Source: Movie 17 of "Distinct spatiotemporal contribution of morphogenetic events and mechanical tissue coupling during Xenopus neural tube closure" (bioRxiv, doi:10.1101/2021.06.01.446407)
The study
The authors film living Xenopus laevis embryos at neurula stages, while the neural plate becomes the neural tube, and track single cells in the neural plate and in the neighbouring surface ectoderm. Other experiments use morpholinos and light-released ATP.

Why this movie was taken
It is part of the description of how the surface ectoderm behaves during neural tube closure. It covers an early period of closure. Single panel, with no morpholino or drug mentioned. Coloured dots mark manually tracked anterior/ventral surface ectoderm cells; coloured lines are their paths so far. Grey appears to show cell outlines and green nuclei, probably membrane and histone fluorescent markers, but the caption does not name them. Confocal, 10x objective; probably a projection of a z-stack. Frames are 3 min apart, 25 frames (about 72 min if none were skipped). No clock, scale bar or orientation label is visible.

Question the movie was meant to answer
Do the tracked surface ectoderm cells move during this period, and if so, in what direction, how far, and do they keep their relative positions?

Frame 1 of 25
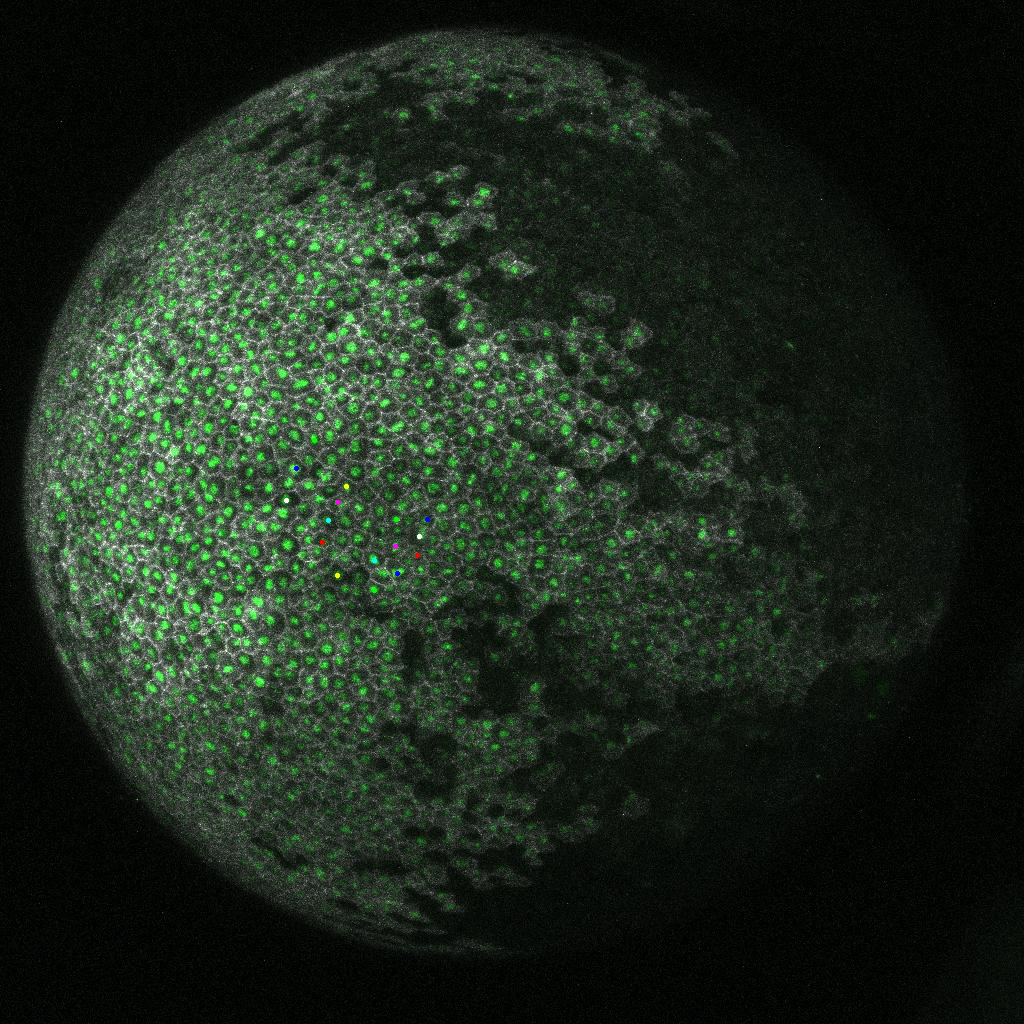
This is the surface ectoderm of a living Xenopus neurula, the epithelium that will become epidermis. In Xenopus it has two layers, and the outer layer's cells are sealed by junctions, so force applied in one place can be carried across the sheet. From other work, neural plate cells close the tube by converging toward the midline and constricting their apices, while the flanking ectoderm advances with the folds until it covers the tube. What moves that ectoderm is disputed: one model has migrating deep ectoderm cells pull the outer layer toward the midline (PMC5106510), while later work describes the ectoderm's medial movement as passive, driven by the neural plate (PMC9868421). Tracking anterior/ventral cells, away from the folds, asks whether movement reaches this region at all, and whether the cells travel together or change neighbours.

At the start, the sheet is continuous: polygonal cells meet at shared borders, mostly with one visible nucleus each, and no gap or wound is evident. The dark areas are probably ectoderm that inherited little of the markers, since labelled cells interdigitate with them at ragged edges, as clones from injected blastomeres do. Very faint nuclei show within them, either weakly labelled cells or labelled cells in the deep layer. The tracked cells form a loose group within the labelled epithelium and have no paths yet. No neural fold is clearly recognisable, so the dorsal direction cannot be assigned with confidence from this frame.

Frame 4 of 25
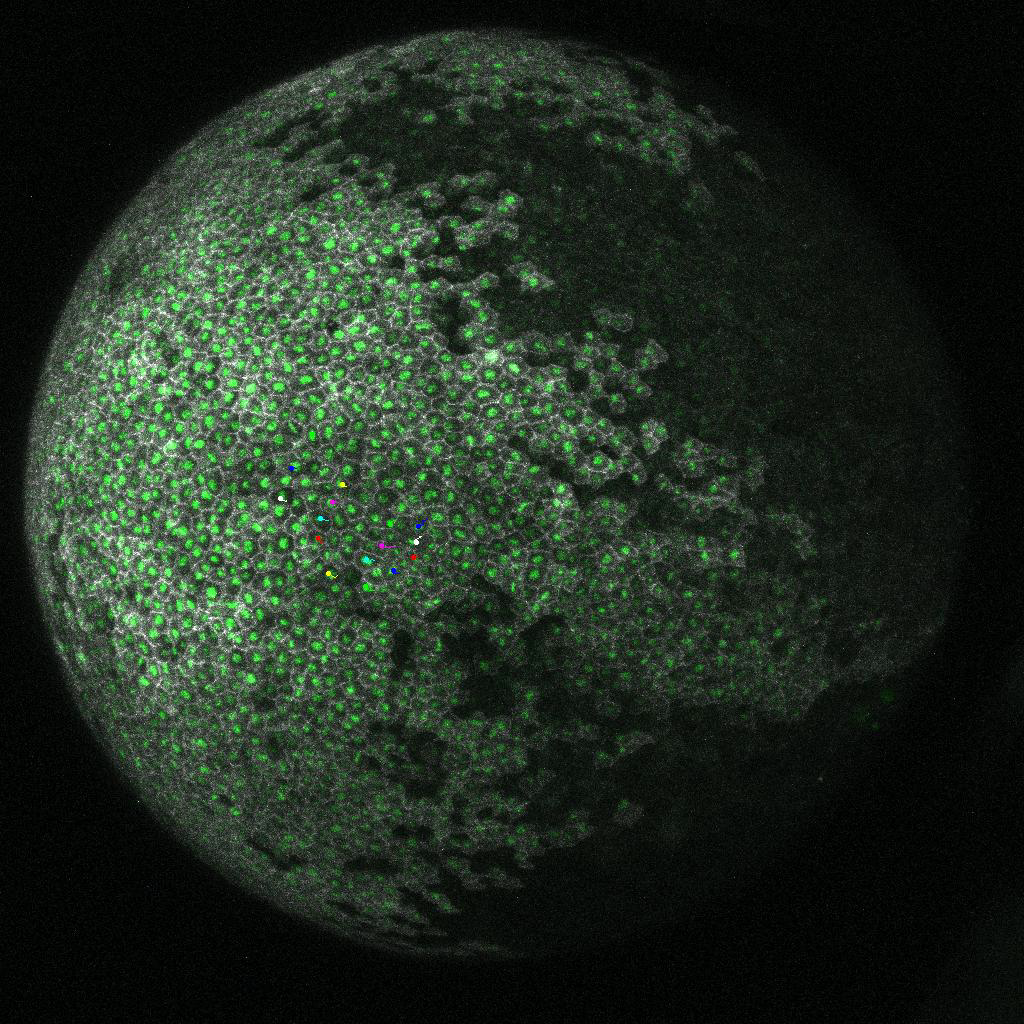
The anterior/ventral ectoderm is already moving, slowly, and the whole visible surface moves with it. Over about 9 min most tracked cells shift a quarter to two thirds of a cell diameter toward the densely labelled side of the embryo. They largely keep their order and none visibly swaps neighbours, which fits junction-linked cells carried in a sheet better than independent crawling. A couple of paths are longer than their neighbours', but the tissue around those cells moves no faster, so this is probably a nucleus shifting within its cell or imprecise marking.

Cells along the ragged border move in a different direction, into the poorly labelled area, typically about one cell diameter and some over one and a half, while their clusters and the unlabelled gaps stay recognisable. The far edges circulate in the same sense. A single turn of the whole embryo, by nearly 3°, accounts for about 85% of the motion across the surface, and the tracked cells are slow largely because they lie near the turning centre. The rest is not rigid: the border turns faster and the lower ectoderm slower than the average, so the sheet may also be shearing. No driving force can be read from this.

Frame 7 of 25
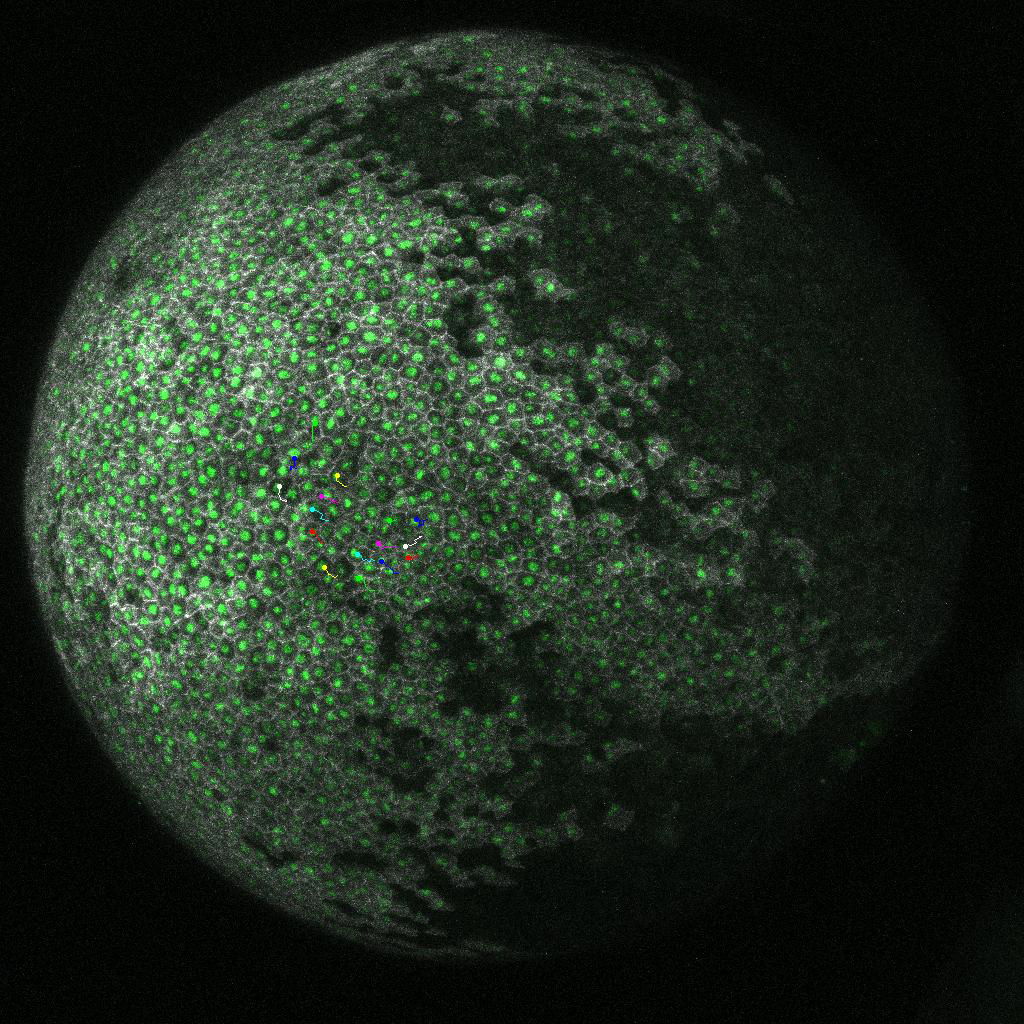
The anterior/ventral ectoderm keeps moving steadily, still as a connected sheet carried by the turning embryo. Over these 9 min most tracked cells advance roughly a third to two thirds of a cell diameter. Their paths now diverge as expected on either side of a turn: cells deeper in the labelled epithelium move mainly toward the upper clone border, while those nearer the middle still slide toward the densely labelled side. Order is kept. One tracked pair appears to separate and another to draw together, but the tissue around both holds its spacing, so these changes may be nuclear shifts or imprecise marking rather than local shear, and no neighbour exchange can be resolved.

Clusters along the clone border again circulate, typically by about three quarters of a cell diameter and at most about one and a half, without fragmenting. The whole surface turns by about 3° more. Angular speed falls from the border, at nearly 5°, to the lowest ectoderm, at about 2°, although the lower cells travel as far as the others because they lie farther from the turning centre. That gradient suggests tissue deformation added to the turn, perhaps from distant pull or local spreading. Tracked displacement alone therefore cannot yet be read as movement toward the folds.

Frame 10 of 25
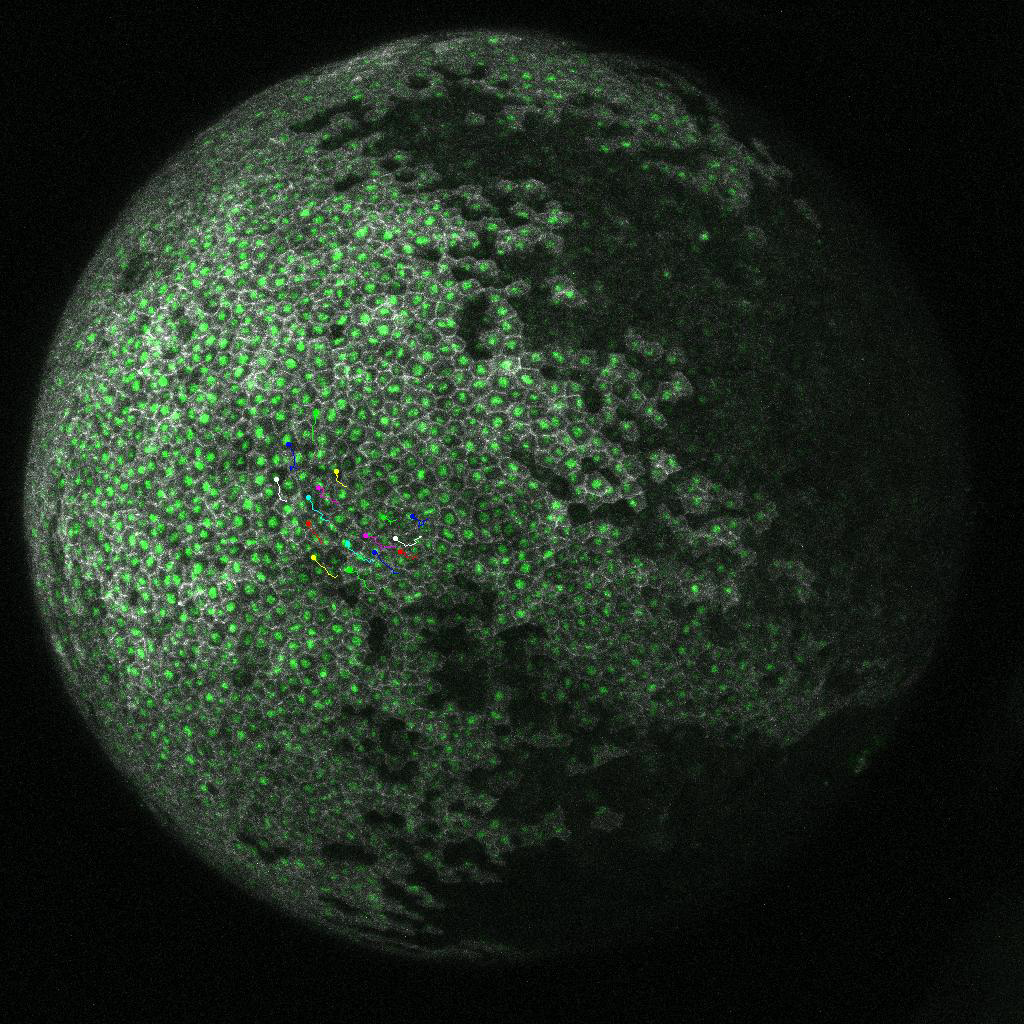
The anterior/ventral ectoderm continues its shared turn, as expected if junctions transmit motion through a connected sheet. The tracked cells nearer the middle now head obliquely, between the densely labelled side and the upper clone border, while deeper cells still go more directly toward that border, so the directions differ less than before but remain fanned out as in a rotation. Over these 9 min most advance about a third to four fifths of a cell diameter. The group has turned by about 10° since the start. Its overall span barely changes and its order holds, with no visible neighbour exchange; small spacing changes between marked cells are not echoed by the tissue around them.

The clone border, with its clusters and gaps intact, still sweeps the opposite way, and the lower ectoderm drifts with the tracked cells, as opposite sides of a turning embryo should. Turning alone does not explain everything: the border turns about 5° in this interval, the ectoderm below the tracked cells about 3.5° and the lowest ectoderm about 2°, so the sheet probably also shears gradually across its width. Whether the folds pull it remains unresolved.

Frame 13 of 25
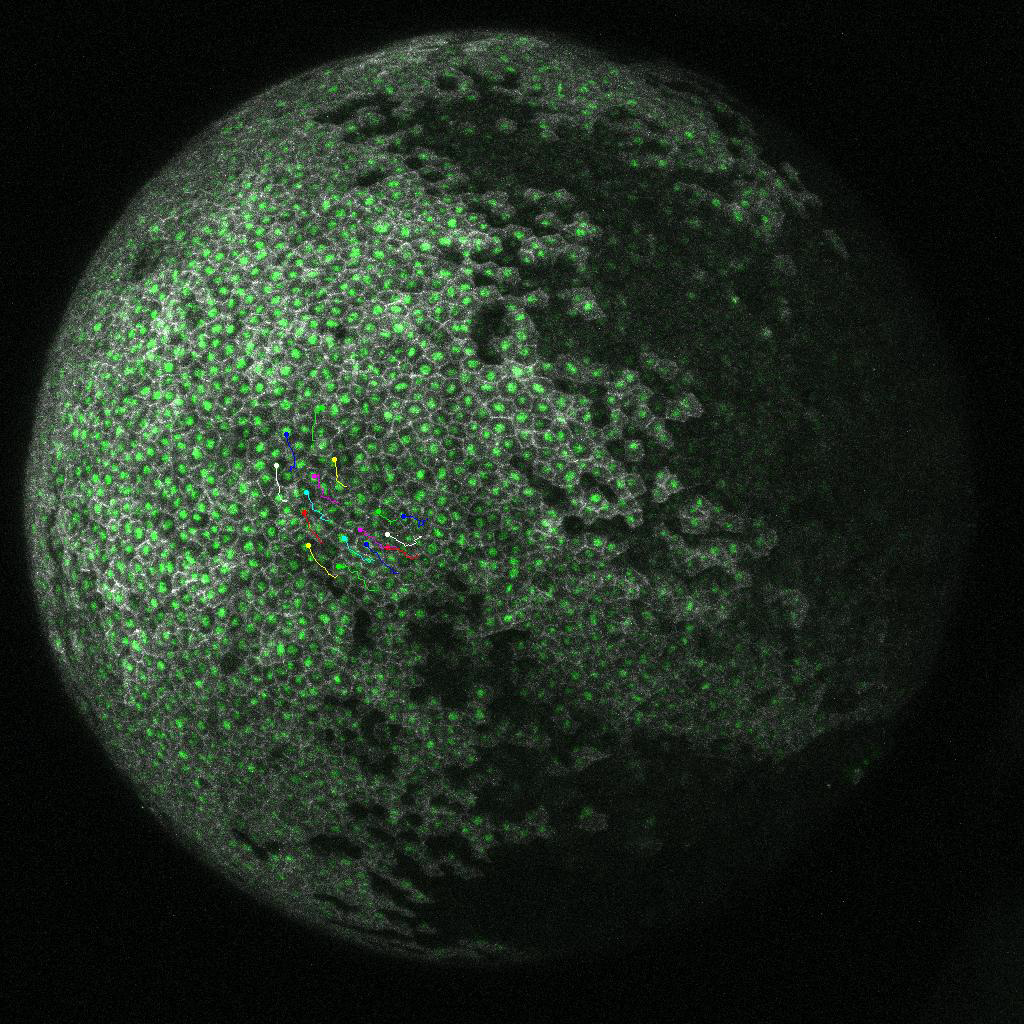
The tracked anterior/ventral ectoderm keeps moving as a connected patch, most of it turning with the whole embryo. Over about 9 min most cells advance two fifths to three quarters of a cell diameter. Those deeper in the labelled epithelium head toward the upper clone border, while those nearer the middle slide toward the densely labelled side. The patch itself turns by about 4° and keeps its order, with no resolvable neighbour exchange.

The upper border, lower ectoderm and far edges circulate in the same sense, with border clusters typically moving about one cell diameter and the fastest nearly two. Tracked cells near the turning centre would be slow in any such turn. Real deformation has also built up slowly since the start: as seen in projection, tissue below the tracked cells has shrunk by nearly a tenth while the border tissue has expanded by about a tenth. A patch shrinking while its neighbour expands is hard to get from rotation alone, and could come from folding-related pull, local spreading or tilt of the curved surface. These paths alone cannot show net movement toward the folds.

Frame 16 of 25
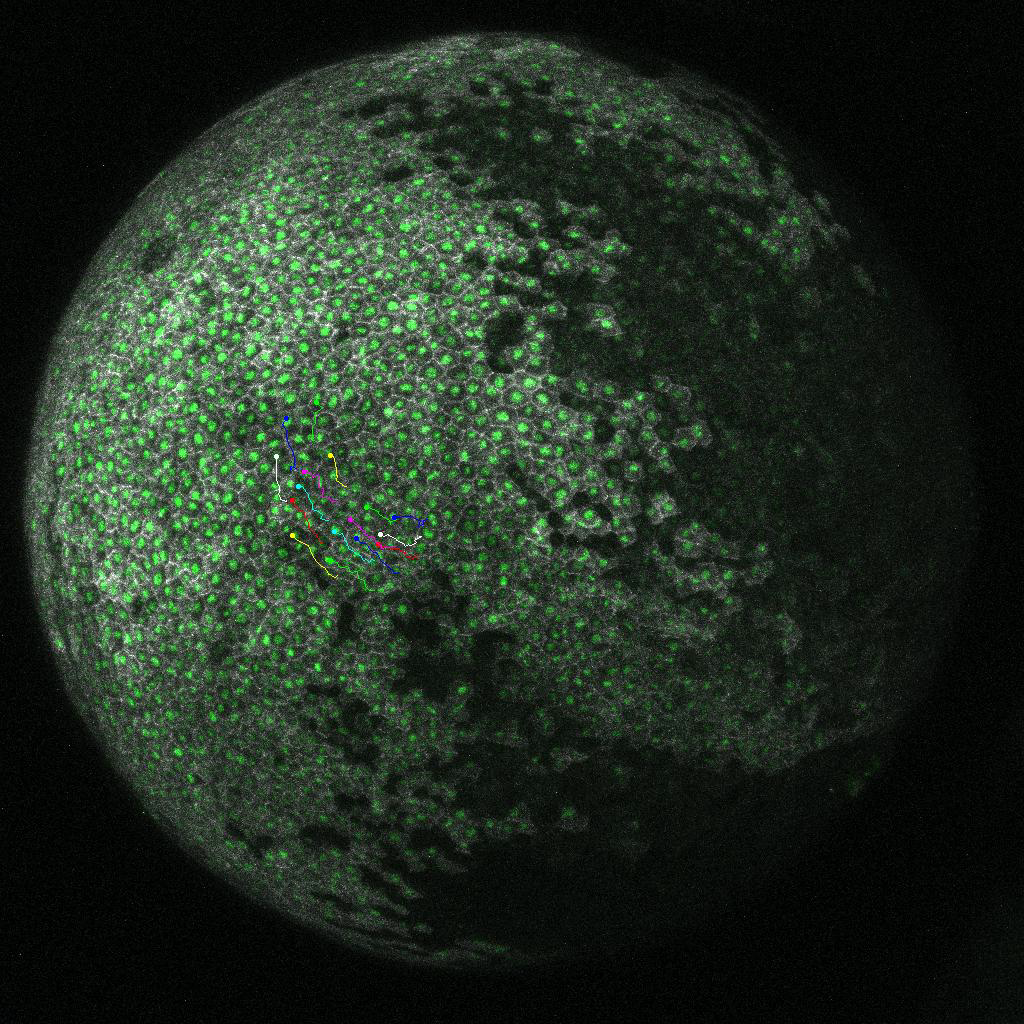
The tracked anterior/ventral cells continue to move as a connected patch, and this interval fits a local turn of the sheet particularly well. Over about 9 min the cells deepest in the labelled epithelium go almost straight toward the upper clone border, those nearest the middle slide sideways toward the densely labelled side, and those between move obliquely. Most advance a third to nearly one cell diameter. Order is kept, spacing changes slightly, and no neighbour exchange can be resolved, as expected if junctions hold the outer layer together.

The upper clone border circulates in the same sense at roughly matching angular speed, its clusters moving up to nearly two cell diameters with their gaps intact. The lower ectoderm follows but lags behind what a rigid turn would give, so some tissue is probably deforming there, though tilt of the curved surface could contribute. The path directions therefore mostly reflect a shared rotation, and pull from the closing folds still cannot be separated from it.

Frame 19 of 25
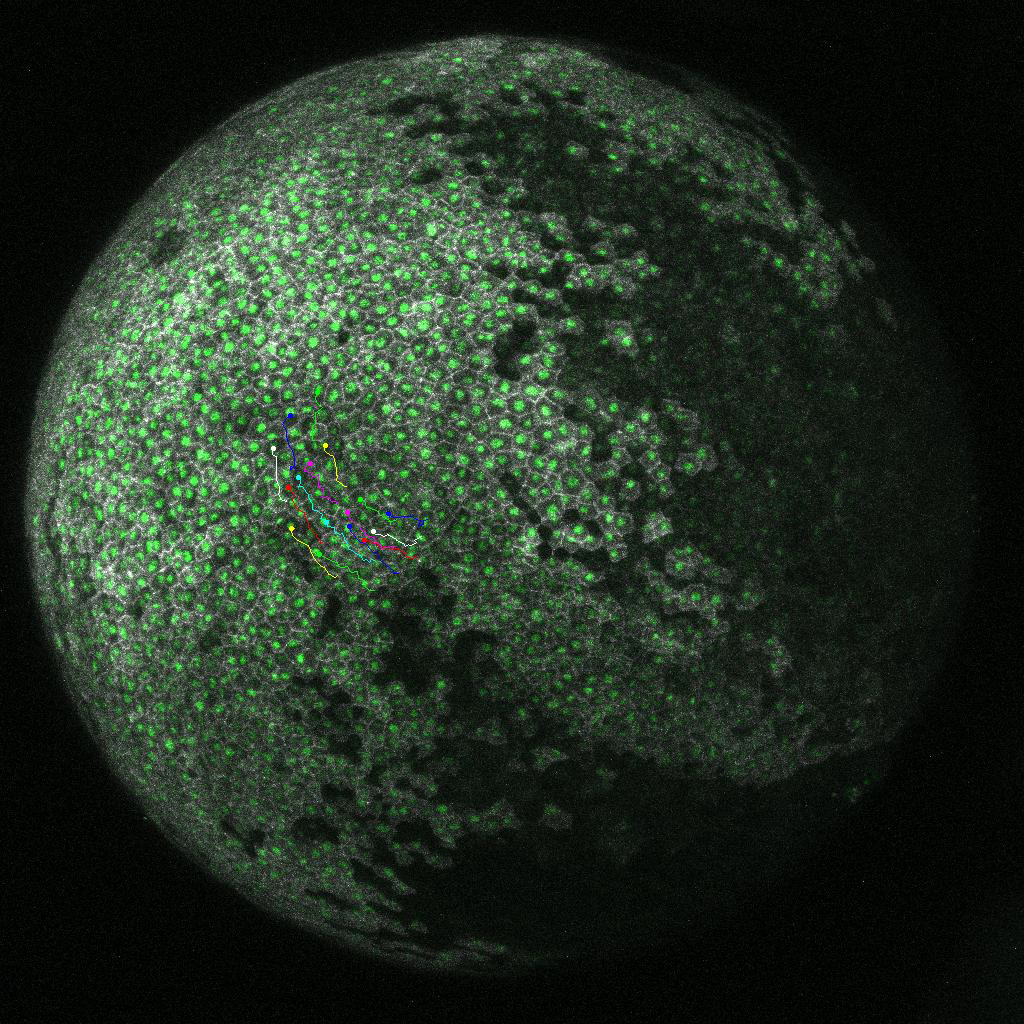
The anterior/ventral ectoderm is still carried round mainly by a shared turn. Over these 9 min most tracked cells advance about two fifths to three quarters of a cell diameter: those nearest the middle slide obliquely toward the densely labelled side, and most deeper cells head toward the upper clone border. The foremost deep cell bends back toward that border, tracing an arc as a turning sheet would make it do.

Some marked cells change spacing by about half a cell diameter, for example a deep cell and one nearer the middle that appear to draw together and a trailing pair that appears to spread. The epithelium around them keeps its spacing, however, so these are more likely nuclear shifts or imprecise marking than local compression or sliding, and no exchange of contacts can be resolved.

Border clusters again move up to nearly two cell diameters with gaps intact, while the lower ectoderm still lags behind a rigid turn. The lower tissue goes on shrinking in projection, now nearly a fifth below its starting area, and the border tissue goes on expanding, so part of that lag is probably true deformation. Fold pull or active spreading could underlie it, but neither is shown.

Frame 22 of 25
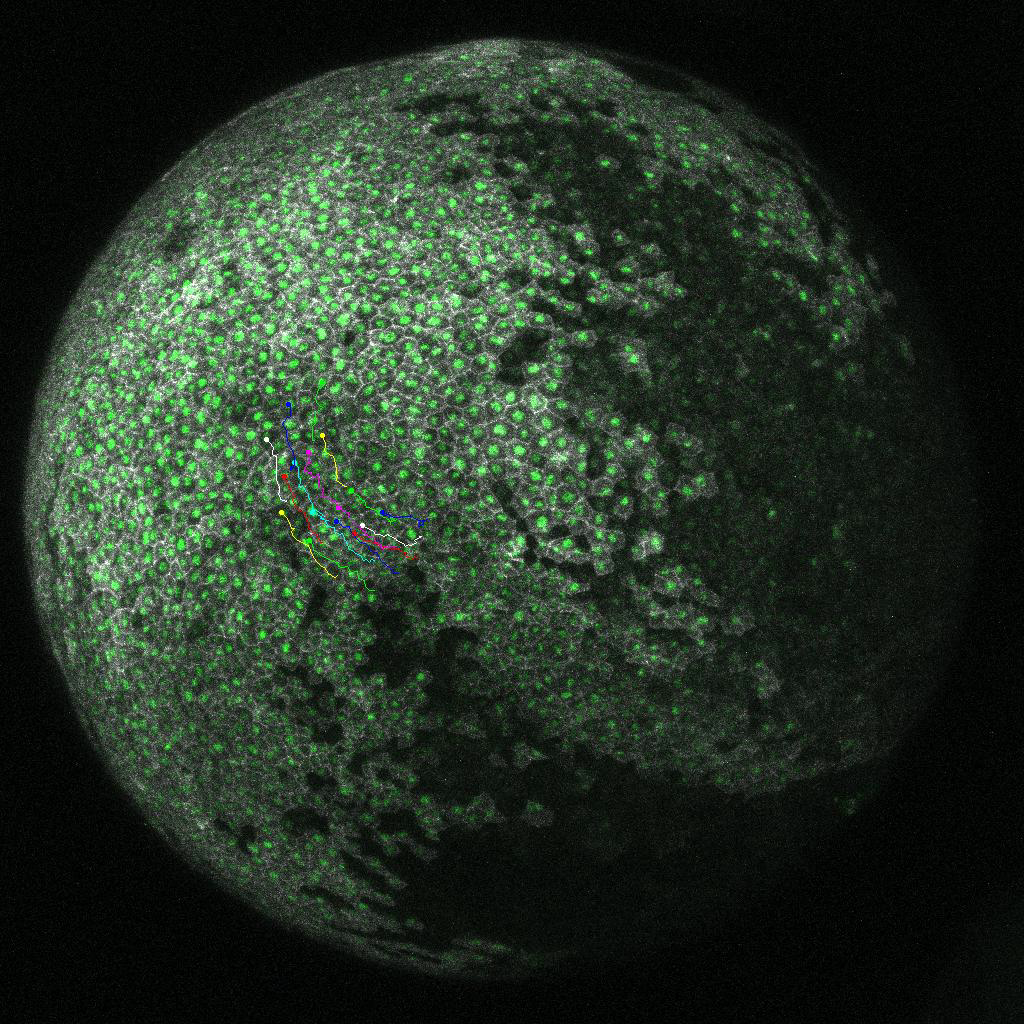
The anterior/ventral ectoderm keeps turning as one connected sheet, and its speed varies with position much as a shared rotation predicts. Over about 9 min most tracked cells advance a half to nearly one cell diameter; the one nearest the turning centre moves only about a third. The foremost deep cell still curves back toward the upper clone border.

The patch keeps its order with no resolvable neighbour exchange, as expected if junctions hold the outer layer together. Border clusters move about one cell diameter with gaps intact. Lower clusters nearer the middle travel just as far, but through a smaller angle, and those farther down turn least, roughly 2° against nearly 6° at the border. The lower tissue has by now shrunk by about a fifth in projection while the border tissue has expanded by about as much, more than the tilt of the curved surface should cause, so the uneven turning probably includes real deformation.

Along their arcs the tracked cells have now travelled about three to five cell diameters, but how much of this is pull toward the folds cannot be read from the paths.

